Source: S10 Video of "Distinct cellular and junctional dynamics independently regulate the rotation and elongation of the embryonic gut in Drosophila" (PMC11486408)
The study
The authors examine how the embryonic hindgut, a tube made of a single epithelial layer, changes shape. In normal embryos it turns left-right asymmetrically and lengthens. They use mutants, live imaging, organ culture with inhibitors and computer models.

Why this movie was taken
It is the drug-treated sample of an ex vivo assay; a separate movie shows the DMSO control. The most posterior part of a late-stage 12 embryo, mainly hindgut, wild type apart from the markers, was dissected before turning began and cultured with 100 µM Y-27632, which blocks Rho kinase, an activator of Myosin II. The hindgut epithelium expresses myr-GFP (green, membranes) and RedStinger (magenta, nuclei). Single panel, laser scanning confocal, anterior on top. Printed clock 0 to 120 min, 25 frames, one every 5 min. No scale bar is visible. The frames carry no treatment label; identification rests on the caption and file number.

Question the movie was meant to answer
What happens to the shape of the cultured hindgut and to its cells over time when Myosin II activity is inhibited?

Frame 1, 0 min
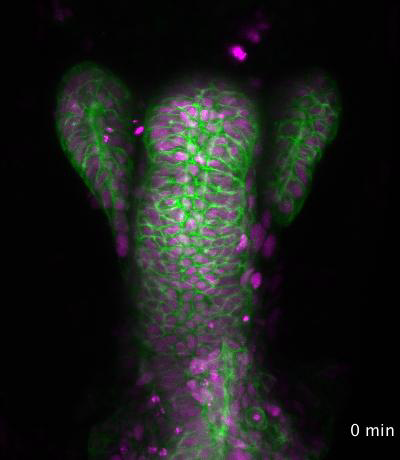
The embryonic hindgut is a tube one epithelial cell thick, with apical faces toward the lumen and basal faces outward. Before turning it is left-right symmetric but already hooked, its anterior part bending toward the ventral side; turning then takes about two hours from late stage 12 [PMC5997448]. Rho kinase phosphorylates the Myosin II regulatory light chain, so Myosin II can pull on cortical actin. In many epithelia this tension shrinks junctions, drives neighbour exchange and keeps cells compact. Y-27632 should lower that tension, testing whether the explant can still change shape and whether its cells hold their form; at 100 µM it may also affect other kinases, such as aPKC.

The hindgut is still straight, broad and nearly mirror-symmetric, consistent with dissection before turning. Myr-GFP outlines tall, tightly packed cells along both flanks, their long axes running from the outer surface toward the midline, with RedStinger nuclei elongated the same way. Along the midline, small polygonal profiles are probably wall cells seen end-on, and the dense membrane there may include apical surfaces near the lumen. The smoothly rounded anterior tip is probably the crest of the hook rather than the end of the tube, so a small change in pitch would change which cells lie there. The two flanking lobes, each an epithelium around a membrane-rich core, are probably Malpighian tubules. The epithelium therefore starts coherent and columnar; one frame cannot show whether the inhibitor has already begun to act.

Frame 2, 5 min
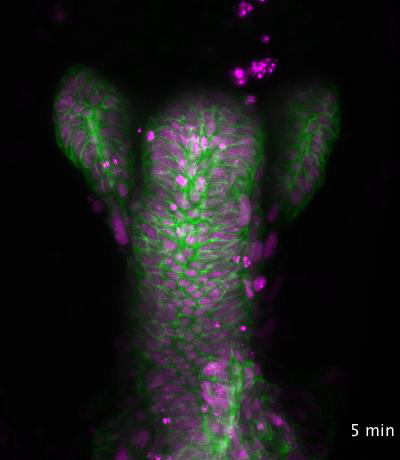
The hindgut has kept its overall form over these five minutes: it is still a straight, broad, nearly symmetric tube, with no sign of turning or clear lengthening. Its cells remain joined in a coherent columnar sheet, so any loss of Rho kinase activity has not made the epithelium collapse or come apart.

What differs is how the anterior wall appears. Its flank cells now fan obliquely outward from a membrane-rich midline strip, with fewer end-on nuclei there, and their myr-GFP outlines look thinner and less distinct. Cells could be tilting as cortical tension relaxes, but the whole explant has also slid slightly posteriorly and individual nuclei are hard to match. A slightly different optical section, perhaps nearer the lumen, is therefore the simpler explanation. Relaxation would be supported if the fanning persists and cell shapes keep changing. The probable Malpighian tubules also keep their epithelium-around-a-core organization.

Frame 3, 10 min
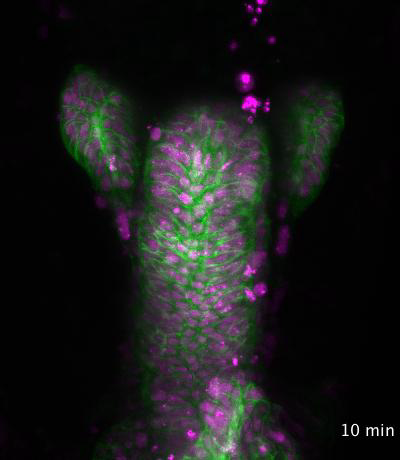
The hindgut epithelium still holds together as a straight, roughly symmetric tube with no turning. Ten minutes into the recording, any loss of Rho kinase activity has not removed the adhesion and packing that hold this columnar sheet together. The explant is nevertheless still settling: its anterior half is now about a tenth broader than at the start, and the patch of midline nuclei farther back has become about 15% shorter along the tube and about 15% wider.

The fanning noted earlier has persisted and sharpened in the anterior half: flank cells now slope inward and posteriorly, meeting the membrane-rich midline as chevrons, which makes a one-frame focus slip less likely. Midline nuclei lie farther posterior, while neighbouring tubules have moved much less in that direction, so drift of the whole explant fits poorly. Cells could be tilting and the wall slackening as cortical tension falls. However, the DMSO-treated companion explant also shows an early posterior shift and shortening of its midline nuclei, so settling or pitching of the curved tube after mounting is the simpler reading. I can follow no neighbour exchange.

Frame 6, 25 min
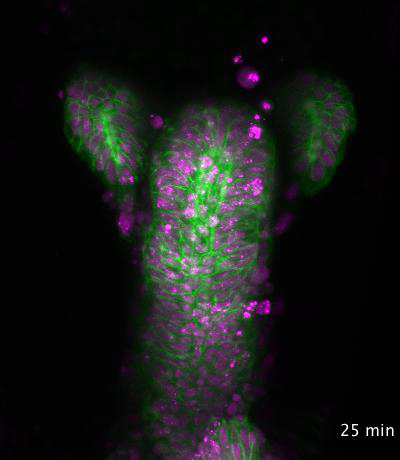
The hindgut epithelium remains continuous and untwisted, so with Rho kinase presumably inhibited its cells still adhere, and no directional turning has begun. In the anterior half, the myr-GFP midline stands out more clearly as two membrane-rich lines flanking a column of rounded nuclei. These lines are probably the apical borders of the left and right walls, with cells of the roof or floor seen end-on between them. The flank cells now lie more nearly transverse, so the earlier chevrons look less like progressive tilting from lost tension and more like a changing section through the tube.

The midline nuclei move posteriorly by about 15% of the tube's width while the tip stays put, yet the spacing among those nuclei hardly changes. The extra distance therefore opens between the tip and the first nuclei, where tissue that was out of view comes into the section. That fits the hooked tube pitching or rolling over its crest better than lengthening by cell rearrangement, and the dimming posterior gut fits pitch too.

RedStinger becomes increasingly punctate in flank cells from 15 min. Stress, reporter aggregation or nuclear fragmentation could produce this, although cell death is not seen in the hindgut during normal turning [PMC5997448].

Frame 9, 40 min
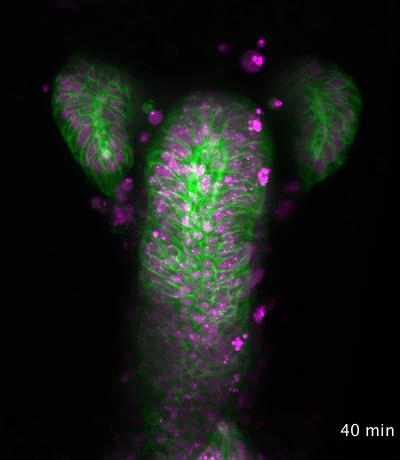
The hindgut is still a coherent, nearly straight tube with no left-right turn, so its cells stay columnar and attached while Rho kinase is presumably inhibited. Its rounded tip has advanced anteriorly, widening the gap to the first recognisable midline nuclei, but the nuclei themselves shift only slightly posteriorly and keep their spacing along the tube. The dorsal or ventral wall we see end-on is therefore not stretching; tissue is entering view at the tip as posterior tissue fades, which points to pitch rather than lengthening. The columns of midline nuclei also draw about a tenth closer together without spreading along the axis, so this is not convergent extension either. The two presumed apical borders remain distinct only anteriorly, and farther back small end-on cells fill the midline, so lumen widening gains little support.

One cluster of RedStinger-bright bodies moves from within a flank to its outer, basal edge. It could be a dying cell being expelled or a macrophage carrying nuclear debris, so the brightest clumps need not be fragmenting epithelial nuclei, though fine puncta persist in the wall. Both probable Malpighian tubules keep their organization and move slightly away from the hindgut.

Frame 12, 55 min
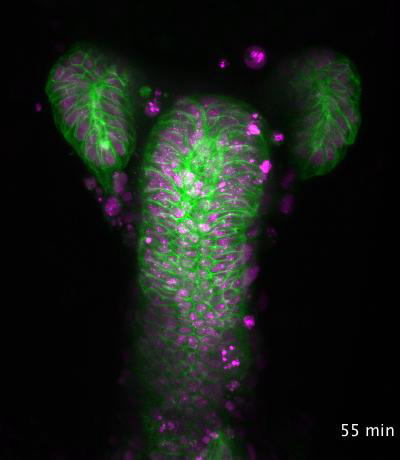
The hindgut stays untwisted, and its epithelium remains continuous, so 55 minutes of recording under presumed Rho kinase inhibition have produced neither turning nor disintegration. Its tip has stopped advancing and even recedes slightly, and the midline nuclei keep nearly the same spacing, so this interval adds no support for lengthening. In the anterior half, the membrane-rich zone between the flanks stands out more clearly as an oval with a fine mesh, probably apical surfaces seen face-on. It occupies about a third of the tube's width and broadens only slightly, if at all, so the change is mainly in brightness and section and gives little sign of lumen widening. Farther back, rounded midline nuclei and their myr-GFP outlines become clearer, and flank cells lie more transverse.

Fine RedStinger puncta persist in both flanks without clearly multiplying, while the nuclei around them keep their shape; slow stress or reporter aggregation fits this better than spreading nuclear fragmentation. The bright cluster at the basal edge moves anteriorly along the surface, and a small body beside the flank shifts outward; a posterior cluster spreads into separate bodies. Macrophages carrying nuclear debris would fit, though extruded dying cells remain possible.

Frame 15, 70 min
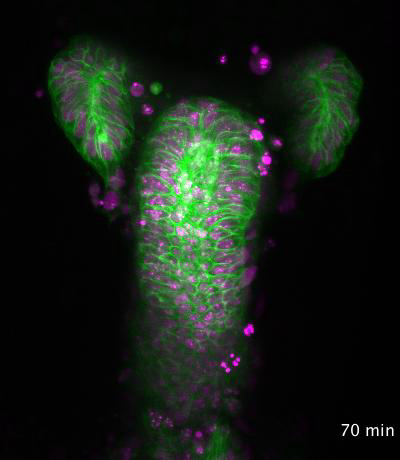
The hindgut has held its shape: after 70 minutes of recording under presumed Rho kinase inhibition, it remains a straight, untwisted tube. Its tip and recognisable midline nuclei both shift slightly posteriorly, with little change in their spacing or outer width, so this interval supports neither lengthening nor widening. The fine-meshed, probably apical zone persists without steadily expanding, which further weakens the case for lumen opening. Flank cells remain tall and mostly transverse, their myr-GFP outlines continuous, so columnar shape and adhesion survive; I cannot follow any neighbour exchange.

The active elements lie outside the wall. At the basal edge, one RedStinger-bright mass separates into a larger body and smaller pieces. Beside a tubule, a round RedStinger-positive body and a myr-GFP-positive sphere move apart. Another rounded cell carries bright inclusions within dimmer RedStinger, which fits a macrophage digesting nuclear debris, though a dying, detached cell could look the same.

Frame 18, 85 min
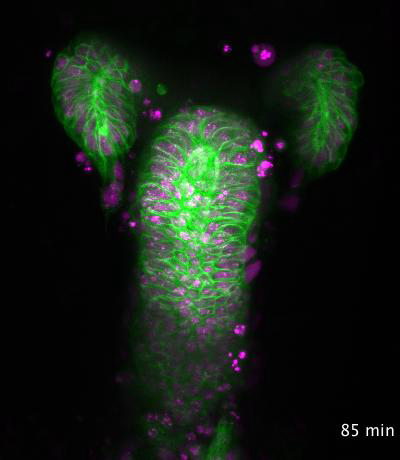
The hindgut still neither turns nor elongates: after 85 minutes of recording under presumed Rho kinase inhibition, its tip has receded posteriorly again, somewhat more than the recognisable midline nuclei, while its width hardly changes. The earlier tip advance has therefore not built into sustained lengthening. Slight shortening or pitch of the explant would explain the recession. The meshed, probably apical zone becomes a more compact oval with clearer borders and does not enlarge, so lumen opening gains no support. Flank cells remain tall and joined, although those around the tip arch more strongly toward this zone, which could reflect bending or a changed section.

Beside the anterior flank, RedStinger-bright masses shift posteriorly roughly with the tip, as if attached to its basal surface. The pieces I described as separating have drawn back into a clump, so that separation was not lasting fragmentation. The myr-GFP sphere briefly touches RedStinger-positive material, then dims and looks smaller, possibly through degradation or by leaving focus.

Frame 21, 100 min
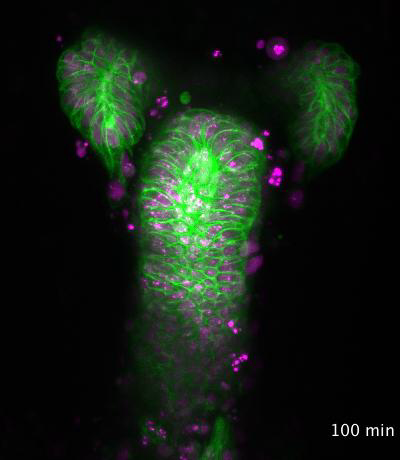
The hindgut is still holding its form without remodelling: after 100 minutes of recording under presumed Rho kinase inhibition, it remains straight and untwisted. Its tip and recognisable midline nuclei drift posteriorly by similar small amounts, so the tube neither lengthens nor clearly shortens. Around the tip, the tall cells converge on the meshed, probably apical zone, which keeps nearly the same width, about a third of the tube. The lumen is therefore neither visibly opening nor closing here. Continuous myr-GFP outlines show that the columnar sheet stays joined.

Outside the wall, one RedStinger-bright mass leaves the flank as a cluster of round bodies, while its anterior neighbour stays against the surface. This fits a mobile macrophage carrying debris or a loosened dying cell, and shows that my suggested attachment did not hold for both. The myr-GFP sphere brightens again as it moves toward the hindgut tip, so its earlier dimming was probably loss of focus rather than degradation.

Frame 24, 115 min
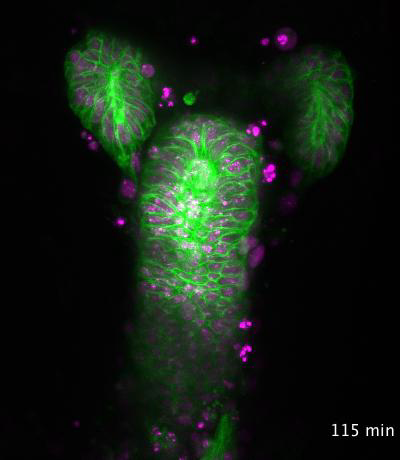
The hindgut is still not remodelling: after 115 minutes of recording under presumed Rho kinase inhibition, it remains straight and untwisted, with almost unchanged width. The tip and anterior midline nuclei drift slightly posteriorly again while small end-on cells farther back hardly move, so the visible tube shortens marginally, if anything; pitch would look the same. The meshed, probably apical zone becomes rounder but no larger, and flank cells stay tall and joined.

One cell in the flank near the tip does change: its myr-GFP outline becomes rounder, and its single bright RedStinger spot gives way to several puncta. It could be dying, with its nucleus breaking up, but a shifting section through the cell or reporter aggregation remains possible.

Both probable Malpighian tubules move back toward the hindgut. Outside the wall, a RedStinger-bright mass moves anteriorly as the tip recedes, so it is not fixed to the epithelium. The myr-GFP sphere becomes bright and knobbly with a small projection, suggesting a blebbing cell or membrane fragment.

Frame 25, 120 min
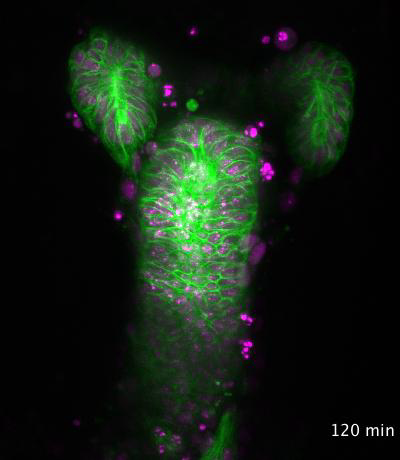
The hindgut ends the recording much as it began: a straight, untwisted tube whose tall cells remain joined by continuous myr-GFP outlines. Over these five minutes its tip recedes only marginally, its width holds, and the meshed, probably apical zone loses its clear rounded border without enlarging. Two hours of presumed Rho kinase inhibition have therefore brought no turning, sustained lengthening or collapse. The companion DMSO explant, by contrast, bends its anterior half to one side into a hook within the same two hours, so hindguts can turn in this culture, as explants do in other work [PMC5997448]. Myosin II activity is therefore probably needed to turn the tube but not, over this time, to hold the sheet together. The movie reports no Myosin II activity, and off-target kinase inhibition or poor health of this one explant could also stall it.

The flank cell I suspected was dying now appears spindle-shaped, with an elongated, finely speckled nucleus, so its rounding was probably a passing section effect. Outside the wall, the myr-GFP sphere has become smooth, and a faint fragment lies nearby, perhaps its shed projection.

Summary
The hindgut is a one-cell-thick epithelial tube with apical faces toward the lumen, hooked ventrally before it turns [PMC5997448]. In many epithelia, Rho kinase activates Myosin II, whose pull on cortical actin reshapes cells and contacts. With that pathway presumably inhibited, this explant stayed a coherent, straight, untwisted tube from 0 to 120 min. In the first 10 min the tube settled: midline nuclei slid posteriorly, their patch became shorter and wider by about 15% each, and chevrons appeared in the anterior wall. The DMSO explant also shifted and shortened early. By 25 min the chevrons had levelled out, more likely a changing section than cell tilting. The gap between tip and midline nuclei grew until 40 min, but the nuclei kept their own spacing, so tissue was coming into view at the hook's crest, probably by pitch, rather than the wall lengthening. From 55 min the tip mostly receded and width changed little. A meshed, probably apical zone, visible anteriorly by 40 min, brightened but stayed about a third of the tube's width. Flank cells stayed tall and joined. Outside the wall, RedStinger-bright bodies kept moving, so some cells or debris remained mobile.

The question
Under presumed Myosin II inhibition, the hindgut did not turn or show sustained lengthening, and it did not collapse: 0, 55, 100 and 120 min show much the same straight, broad tube. The DMSO explant, in the same culture and time, bent sideways into a hook by 120 min. At the cell level, the companion tracking movies cover the first 60 min: columns of midline nuclei stayed within about 4° of the body axis with the drug, but tilted from about 3° to 22° in DMSO, so the lateral displacement that accompanies turning did not occur. In other work such displacement arises from cells sliding past their posterior neighbours [PMC5997448]. Cells remained columnar with continuous myr-GFP outlines, clearest at 100 and 120 min. This supports a need for Rho kinase activity in turning but not, over two hours, in holding the sheet together. It rests on one explant per treatment shown here; linking it to Myosin II needs a Myosin readout, and linking it to Rho kinase needs a second inhibitor or genetic test and evidence that the explant is healthy. I could not follow neighbour exchange or measure apical cell shape, because the section changed and the posterior dimmed.

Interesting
1. Fine RedStinger puncta became prominent across the flank epithelium by 20 to 25 min and persisted to the end. Similar puncta occur in the DMSO tracking movie, though mostly fewer, so they are not simply a drug effect. They could be stress, reporter aggregation or debris taken up by neighbours. Confidence is high for the puncta, low for the cause. Test: a histone marker and a caspase sensor, in drug and DMSO.

2. RedStinger-bright bodies moved along the basal surface, and one mass left the flank by 90 to 100 min; a large round cell kept bright inclusions within a dim signal for most of the movie. The DMSO explant has even more such bodies, so the drug is not needed for them. Macrophages clearing dying cells would fit, and so would detached dying cells. Confidence is moderate for mobility, low for identity. Test: label macrophages independently, and use embryos lacking them.

3. The anterior apical-looking zone grew brighter in myr-GFP and changed outline while its width stayed nearly constant, so the lumen probably did not open. The DMSO explant's myr-GFP brightens as well, so reporter build-up or a change of focus could explain it. Confidence is moderate for the constant width, low for its identity. Test: full z-stacks with an apical marker and lumen volume measured over time.

